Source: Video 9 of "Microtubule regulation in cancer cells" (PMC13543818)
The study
The author uses live fluorescence microscopy and computer tracking of growing microtubule ends to compare microtubule regulation in several cultured cell lines and patient-derived samples. One part asks what overexpression of the oncogene MYC does, comparing hTERT-immortalized human retinal pigment epithelial (RPE) cells that express very little MYC with RPE-MYC cells engineered to overexpress it constitutively.

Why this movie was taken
It is one of several example recordings of dividing RPE-MYC cells. The file has no caption; its identity is taken from the file number and the text. The single greyscale channel shows EB1, a protein that binds transiently to growing microtubule plus ends and appears as small moving comets; the label is probably EB1ΔC-2xEGFP, the construct named for other cells in the paper. One panel, 120 frames. The frame interval and scale are not stated for this movie (half-second intervals for one minute are given for organoid movies), and no clock or scale bar is visible in the frames supplied.

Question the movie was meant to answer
How are the mitotic spindle and its poles organised in dividing cells that overexpress MYC, and how do they behave during the recording?

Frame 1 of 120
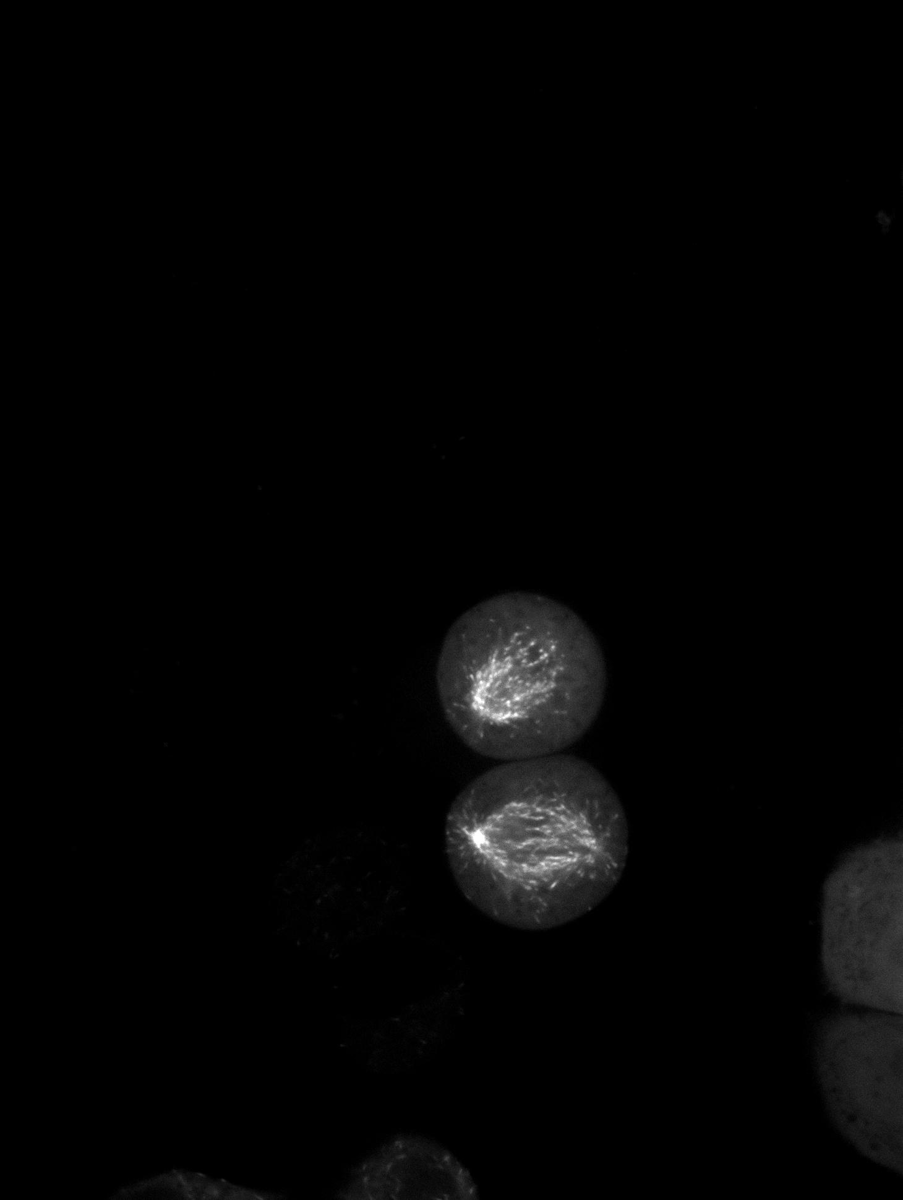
Two neighbouring RPE-MYC cells have rounded up for mitosis, and each has rebuilt its microtubules into a spindle that will capture and separate the chromosomes. Centrosomes and other nucleation sites start the microtubules, motors and crosslinkers gather their minus ends into poles, and the plus ends grow toward chromosomes, the opposing half-spindle or the cortex. EB1 recognises the growing tip and soon lets go behind it, so each comet marks a microtubule that is growing now; stable or shrinking ones go unseen, and unbound EB1 probably gives the cytoplasmic haze.

The lower cell has a bipolar spindle: comets arch between two poles, and short astral comets point toward the cortex. One pole is compact and intense, the other weaker and more spread out, which could mean real asymmetry or simply a tilted spindle with that pole out of focus. The upper cell shows a dense, broad end with comets fanning away from it and no clear second pole; a steeply tilted spindle or disorganised poles would both fit. Chromosomes are unlabelled, so the lower cell is probably in prometaphase or metaphase, with no sign of a cleavage furrow. The recording asks whether poles under high MYC stay focused, balanced and in place; without a low-MYC control, it cannot assign cause.

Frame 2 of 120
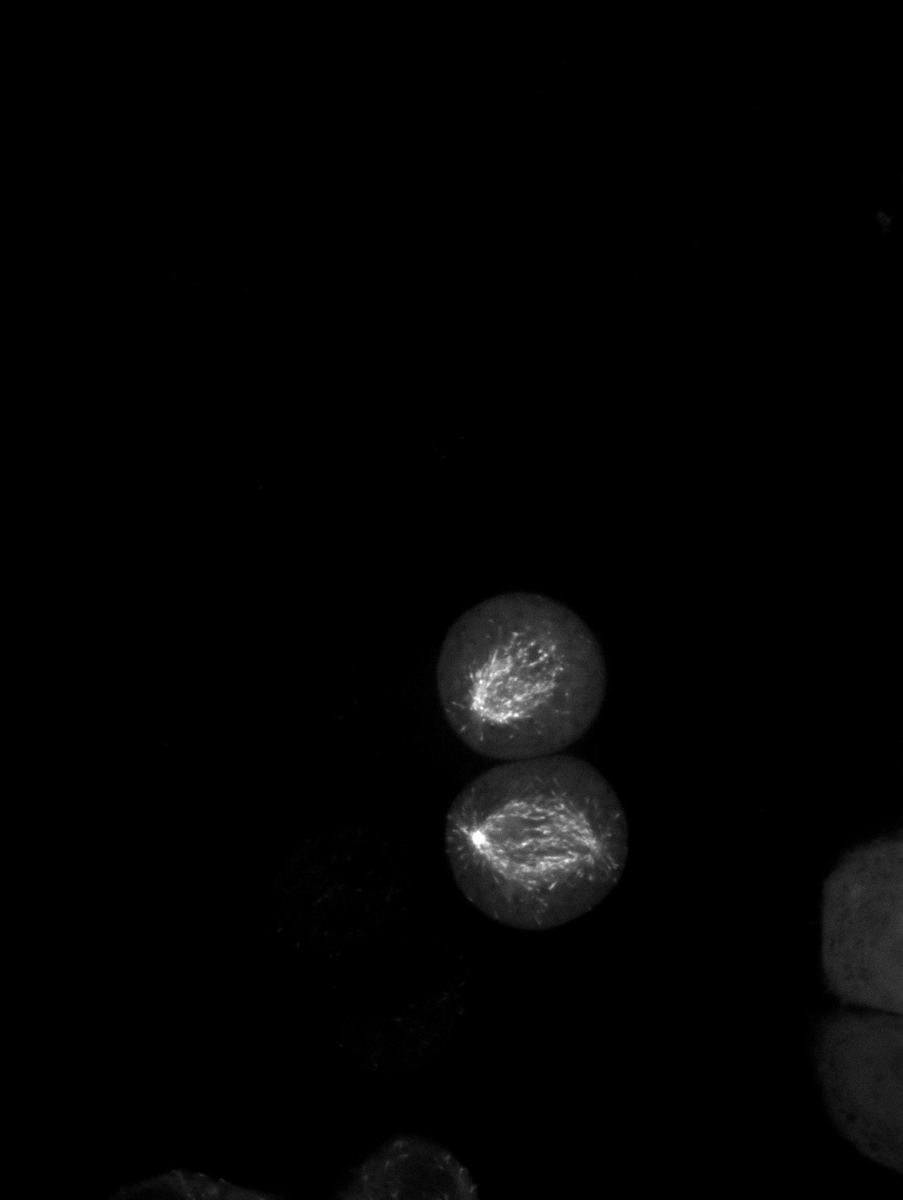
Individual microtubules keep growing while both spindles hold their form, the steady state in which a mitotic spindle normally works. In both cells the fine pattern of EB1 comets has changed slightly within the arcs and around the poles, yet the lower cell's two poles and the upper cell's broad, dense end have not moved. EB1 molecules exchange quickly at growing tips, in other cells typically in under a second, so a comet advances because new EB1 binds fresh lattice ahead while older EB1 leaves behind, not because one cluster is carried along.

The lower cell's poles remain unequal, so that difference is not a single-frame fluctuation, although a tilted spindle still explains it as well as unequal nucleation would. One interval is too short to judge pole drift or spindle rotation, and two frames of such crowded comets do not give reliable growth directions.

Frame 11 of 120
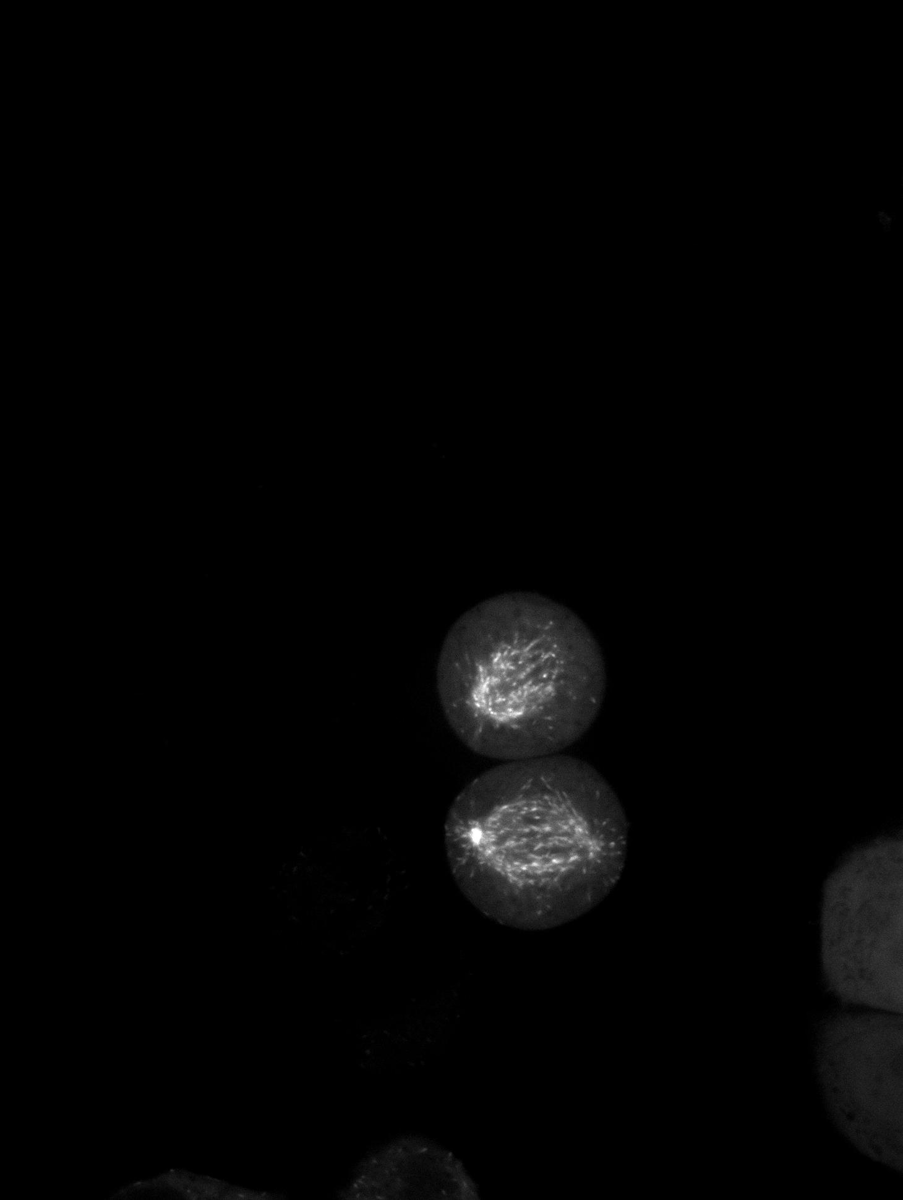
Both spindles keep their architecture while the growing microtubules that build them are replaced, so this is turnover within a standing structure. In the lower cell, comets still fill the arcs between two poles, and no furrow or anaphase-like lengthening has appeared. The clearest change is a row of comets arching from the weaker pole's side over the outside of the spindle toward the cortex next to the upper cell. It persists over several frames, so it is probably a set of long microtubules growing along similar paths. In other cells, such microtubules let cortical dynein pull on and position the spindle, but no substantial rotation follows here. The weaker pole also has a clear spray of short astral comets, so it is an active microtubule-organising site despite its lower intensity.

In the upper cell, the dense end now looks more like a broad rim than a focus, and round spots opposite it may be comets seen end-on. Both fit a tilted spindle, though poor pole focusing remains possible.

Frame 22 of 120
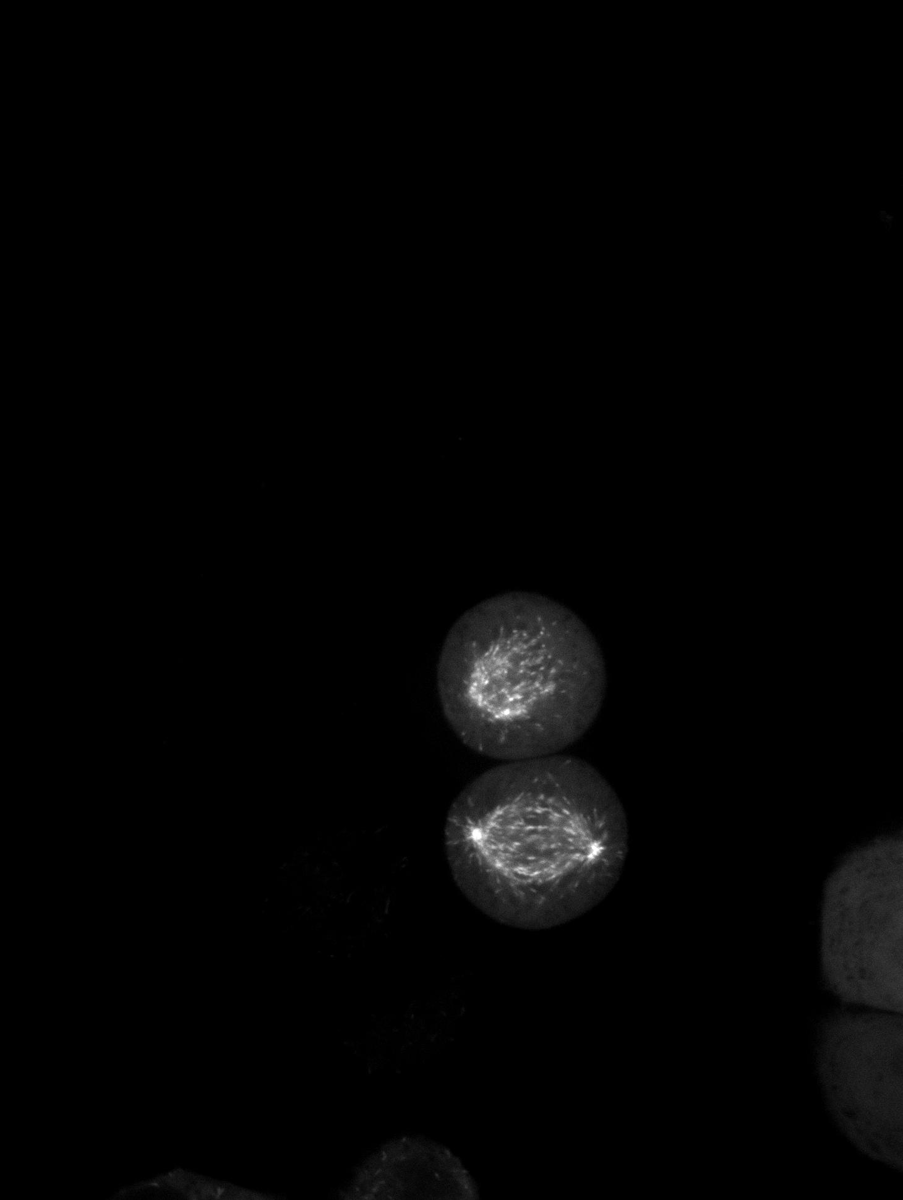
The lower cell's weaker pole has become a compact, intense focus with its own aster, so this spindle has two well-organised poles. The change starts around frame 17 and is largely complete by frame 22, while the opposite pole stays put and becomes slightly smaller and dimmer. The most likely cause is the spindle rocking in depth, probably from shifting astral and cortical forces, which would lift one centrosome into the focal plane as the other begins to leave it; a small focus drift would look similar. Real centrosome growth is less likely, because recruiting nucleating material usually takes minutes. The inequality noted earlier therefore now looks mainly like tilt rather than unequal nucleation.

The row of comets arching toward the upper cell has broken up, as its microtubules stopped growing or left the plane. Pole separation hardly changes and no furrow appears, so there is no sign of anaphase. The upper cell keeps its broad rim without a clear second pole.

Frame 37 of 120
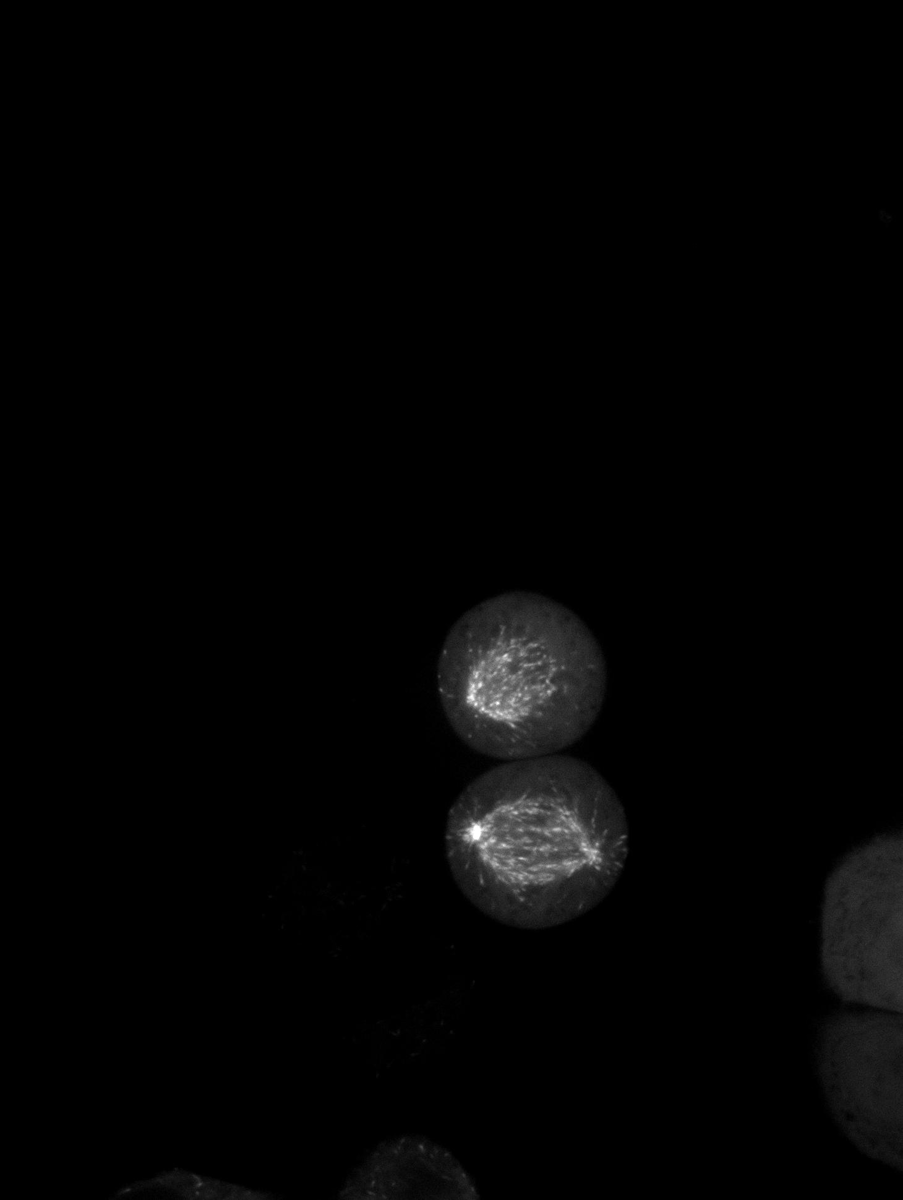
The lower cell's spindle changes in depth and in the plane. Its previously weaker pole stays compact until about frame 26, opens into a star-shaped aster by frames 28–30, and is diffuse by frame 37, while the opposite pole becomes larger and more intense. This quick, reciprocal reversal fits a tilted spindle rocking in depth and argues further against centrosome growth, though focus drift across poles at different depths could do the same. The axis also turns by about four degrees up to frame 31 and then eases back by about two, with the near pole moving toward the upper cell while the cell outline stays still. That part is more likely real movement of the spindle than focus drift. The fading pole still sends out distinct astral comets, some long and near the cortex, where growing tips could reach force generators, but no pulling is visible. Pole separation barely changes and no furrow forms, so the cell still looks pre-anaphase.

In the upper cell, the dense rim gathers by frames 35–37 toward one corner, from which comets fan outward. The minus ends may therefore be better focused than the earlier rim suggested, with a pole just coming into the plane; local refocusing is also possible. A second pole is still not evident.

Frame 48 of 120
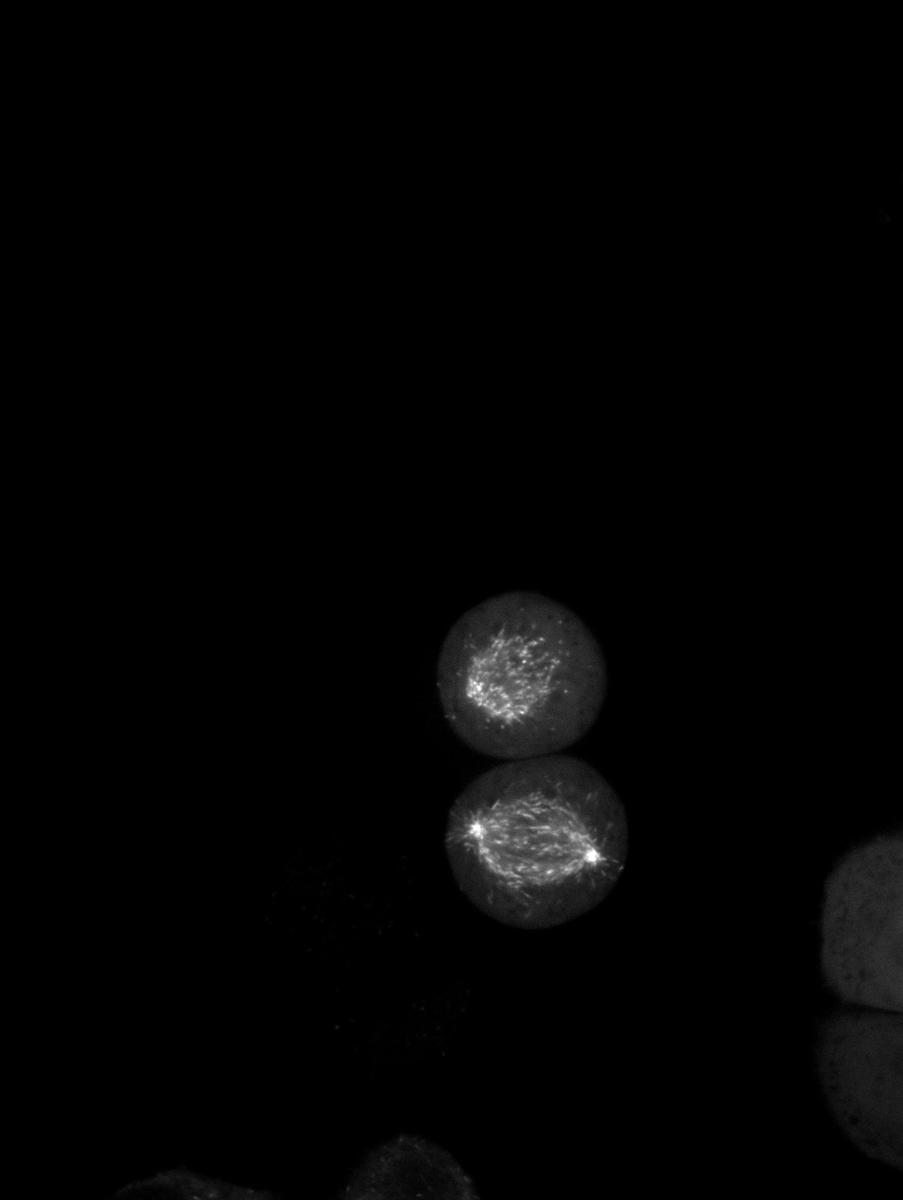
The lower cell's spindle keeps two focused poles as their intensities reverse a second time. Its diffuse pole begins to condense at about frames 41–43 and is intense by frame 48, while the opposite pole shrinks to a smaller star with its aster still radiating. Repeated gain and loss this fast makes centrosome assembly and disassembly very unlikely. A small bright cluster just inside the condensing pole, seen around frames 39–43, stretches into a streak and moves inward along the arc. It is probably a bundle of growing tips and not an extra pole.

The upper cell offers only a weak test of focus drift. Its dense end becomes rounder and grainier, but its brightest patch stays at the same corner through frame 48 and does not disperse, so the two spindles do not clearly change together. The lower spindle is probably tilted; rocking and a shift of the focal plane both still explain the alternation. Its axis also turns by about three more degrees within a still cell outline, so some of its movement is probably real.

The upper cell's second pole remains unseen. Comets continue to fill the lower cell's arcs between poles whose separation barely changes, so microtubule growth continues within a steady, apparently pre-anaphase spindle.

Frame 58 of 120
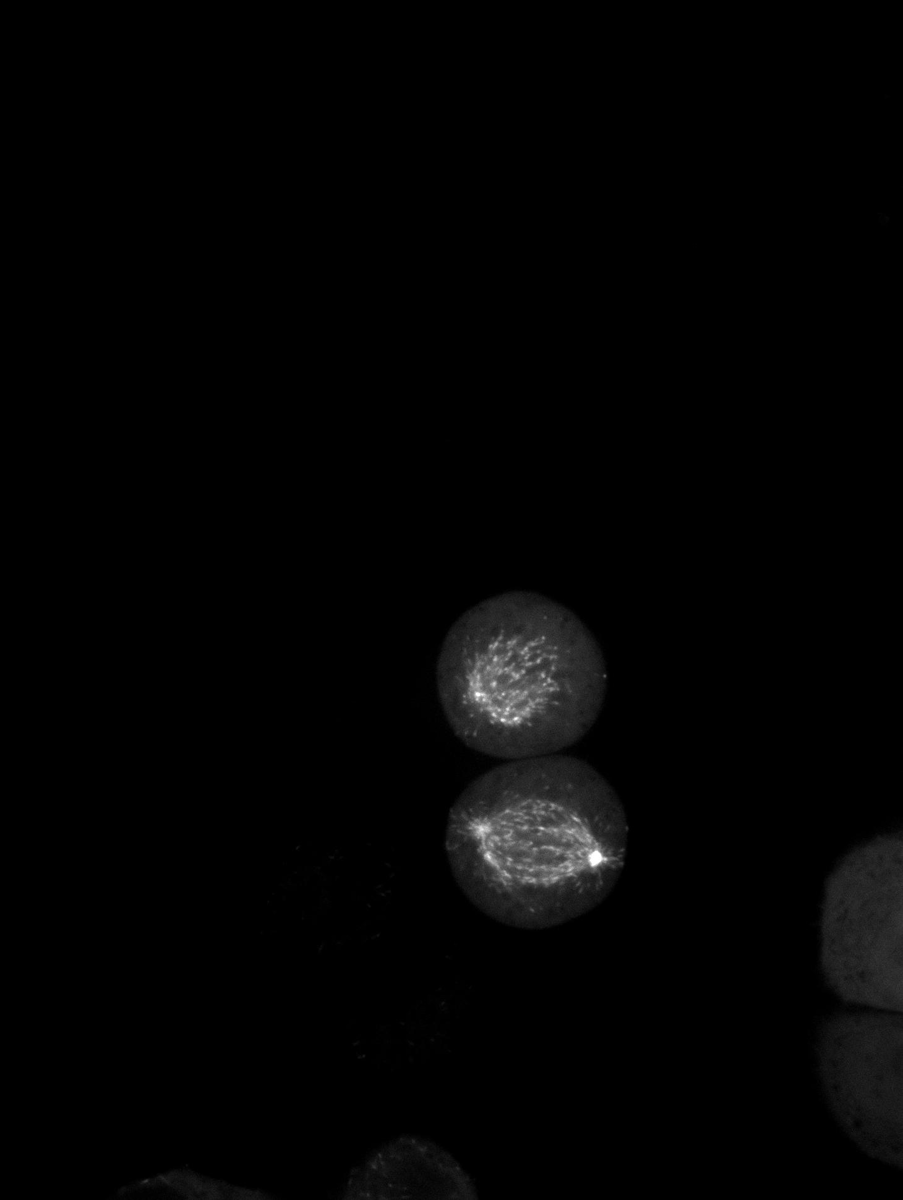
The lower cell holds its bipolar spindle at nearly constant length while the intensity difference between its poles grows instead of reversing. The already intense pole becomes a larger, brighter focus, and from about frame 53 the opposite pole softens into a diffuse aster, most likely as its centrosome leaves the focal plane. Both poles also creep slightly toward the brighter pole's side, by about 4% of the spindle's length, while the cell outline stays fixed, so the spindle has probably shifted a little within the cell. Uneven cortical pulling on astral microtubules could do this, but so could changing tilt.

The upper cell's brightest patch stays at the same corner of its dense end, narrows slightly by frames 57–58, and is joined by a second dense patch along the rim. That corner persists while the lower cell's near pole fades strongly, so one focal-plane shift shared by both cells does not readily explain everything; at least one spindle is probably also moving. The two patches could belong to one broad pole cut obliquely or to two foci, which this plane cannot separate. No opposite pole is seen, and neither cell shows anaphase or a furrow.

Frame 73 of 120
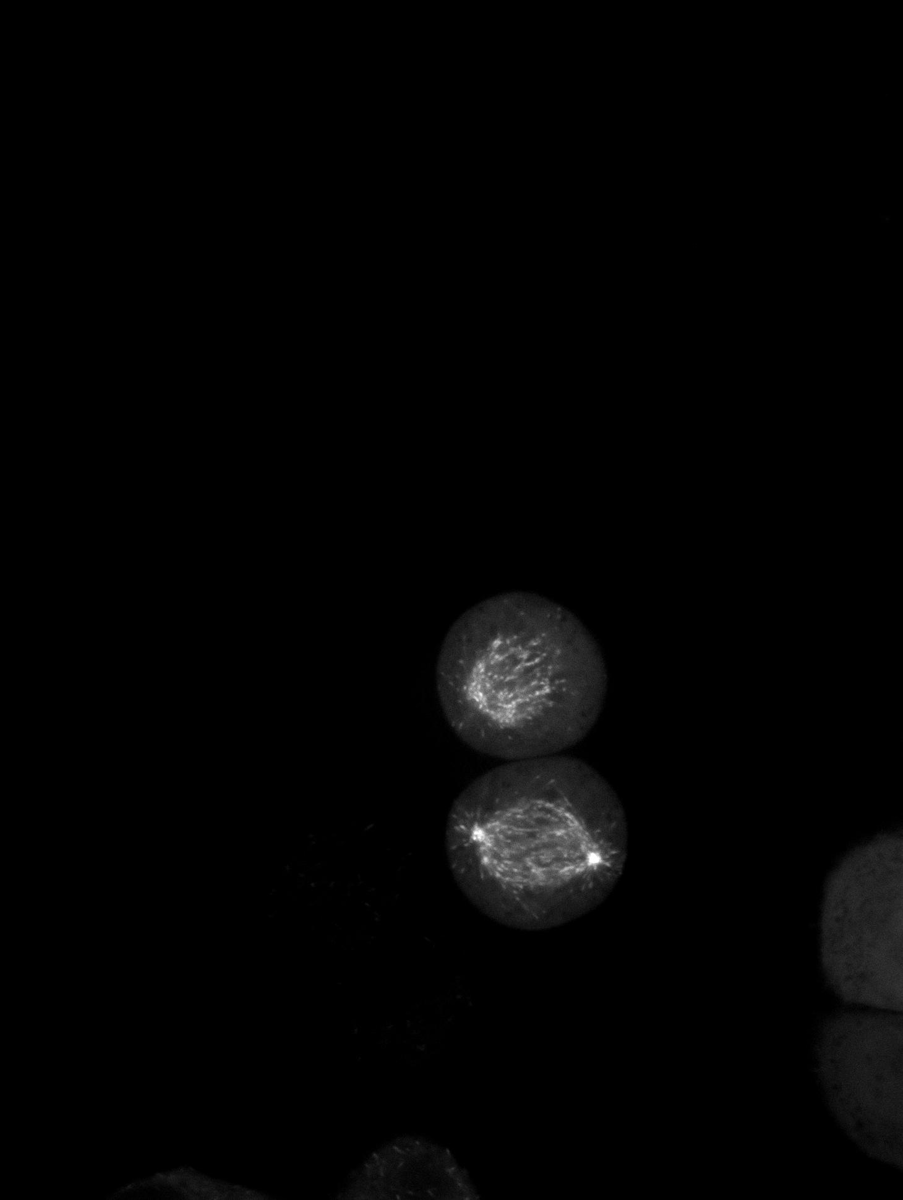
The lower cell's spindle now shows both poles as compact foci at once. Its diffuse pole starts to condense around frame 63–65 and is intense by frame 73, while the opposite pole shrinks only slightly and keeps its aster. The spindle has therefore probably levelled closer to the imaging plane, though a focal plane midway between the poles could also catch both. The two poles now look similarly active, so their earlier inequality need not mean unequal nucleation, and no extra pole is evident. The recovering pole also edges toward its cortex, reversing some of its earlier drift and turning the axis by a few degrees. Straight comets beyond the arcs show some long microtubules growing toward the cortex, where they could help position the spindle, but pulling remains a guess.

In the upper cell, the corner focus spreads back into a broad rim with comets still fanning away. Earlier that corner sharpened alongside the lower pole now recovering, so the two spindles again fail to follow one shared focus shift. Neither cell shows anaphase.

